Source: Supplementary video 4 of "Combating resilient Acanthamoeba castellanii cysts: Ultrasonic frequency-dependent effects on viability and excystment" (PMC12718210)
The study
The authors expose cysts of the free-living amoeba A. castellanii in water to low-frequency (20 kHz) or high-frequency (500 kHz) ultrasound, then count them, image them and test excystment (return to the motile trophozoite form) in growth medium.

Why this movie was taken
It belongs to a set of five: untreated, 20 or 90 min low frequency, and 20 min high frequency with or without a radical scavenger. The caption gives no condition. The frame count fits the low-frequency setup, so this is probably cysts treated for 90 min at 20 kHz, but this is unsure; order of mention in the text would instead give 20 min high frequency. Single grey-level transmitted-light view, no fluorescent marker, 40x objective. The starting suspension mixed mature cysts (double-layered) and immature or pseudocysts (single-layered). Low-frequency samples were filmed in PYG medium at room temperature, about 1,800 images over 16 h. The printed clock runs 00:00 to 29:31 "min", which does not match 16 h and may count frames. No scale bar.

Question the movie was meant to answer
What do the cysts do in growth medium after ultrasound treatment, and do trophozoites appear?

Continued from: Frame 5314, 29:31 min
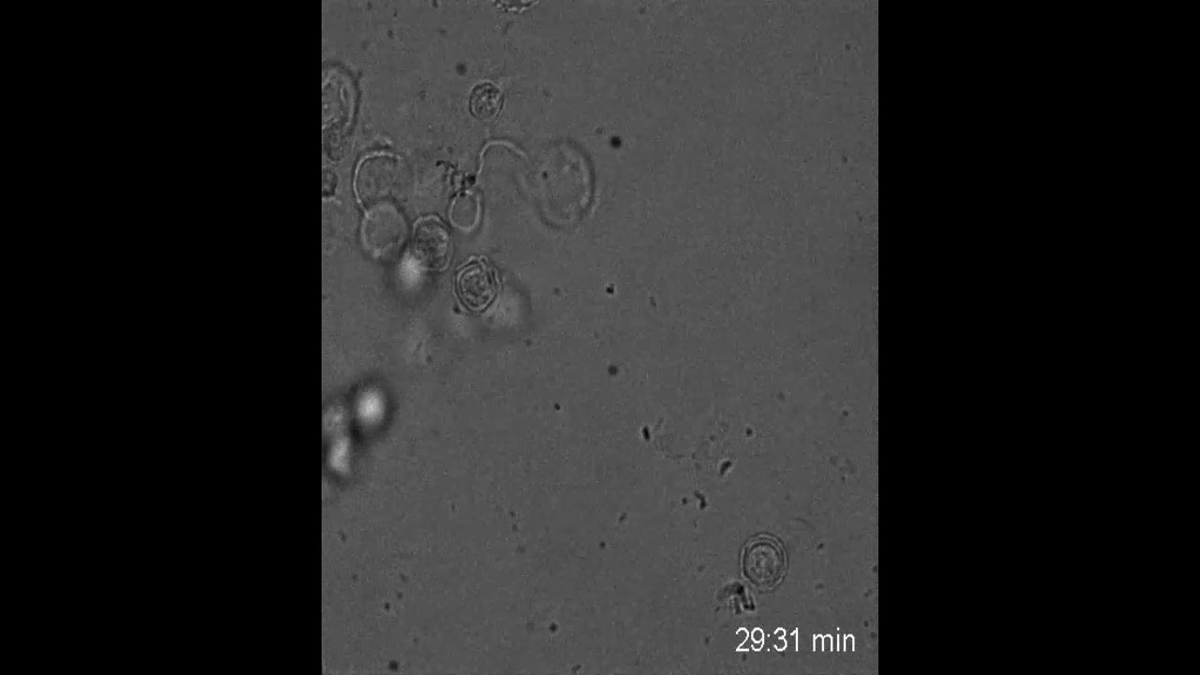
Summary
*Acanthamoeba* survives stress as a walled, dormant cyst. In nutrient medium, a living cyst can reactivate and leave through an ostiole as a crawling trophozoite. Here the population begins mixed and damaged, with intact cysts among torn or nearly empty walls (00:00). This fits cavitation damage, though earlier excystment could also leave shells. If each clock second is one image, the movie spans about 16 hours.

The cysts that can be followed stay closed throughout, but trophozoites cross the field twice. From 08:12 to 09:06 (about four and a half to five hours) one tugs the large wrinkled cyst, spreads as three bodies linked by thin strands, and hauls several cysts, a clump and a ghost out of view by 09:12. The field is then quiet until 27:13. From 27:16 a granular trophozoite crawls in, moves among ghosts and empty walls, turns back at 27:43 and tows walls and closed cysts as a linked raft, leaving view by 27:55. The raft settles by 28:13 and rests until 29:31.

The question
The movie answers the question partly. The cysts do not visibly excyst in growth medium: the double-walled cyst beside the dark clump keeps the same contents and wall spacing at 00:00, 12:03, 17:07, 24:28 and 29:31, and no other traceable cyst is seen to open. Active trophozoites do appear, at 08:12 to 09:06 and 27:16 to 27:52, so at least one living amoeba was in the sample. Both times it entered from outside the field, so whether it excysted after treatment or was never encysted is unknown, and the two passages may be one cell or two. Closed cysts may be dead, injured or slow, and others left view. With the treatment uncertain and no untreated control here, the movie cannot show that ultrasound caused the inactivity.

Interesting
First, a trophozoite tows closed cysts and empty walls as a linked raft (27:43 to 27:58), while the double-walled cyst stays fixed. That the amoeba drives this is nearly certain; how the pieces are joined is not. Sticky wall material or debris threads are likely, and such towing could disperse cysts that have not hatched. Companion movies also show trophozoites carrying cysts. Wall-glycan staining and tracking of cysts with and without amoebae would test this.

Second, the first trophozoite is three bodies on thin strands, with both ends crawling apart (08:45 to 09:03). It may be incomplete division or one overstretched cell. My confidence in either is low, and a link to ultrasound is unshown; DNA staining and counts in untreated cultures would decide.

Third, the right-hand paired cyst, whose layers were hard to resolve at 00:00, shows a wrinkled ectocyst by 27:49. Focus or tilt probably hid it, so single-plane images could miscount mature cysts as immature. I am moderately sure; focal stacks with calcofluor white would test it.

Fourth, bacterium-like rods and specks become several times more numerous near the branched clump by about 14:30, then level off or fall, while other patches hardly change. Settling and sticking, limited bacterial growth, or both would fit. Viability staining and plating would distinguish these.

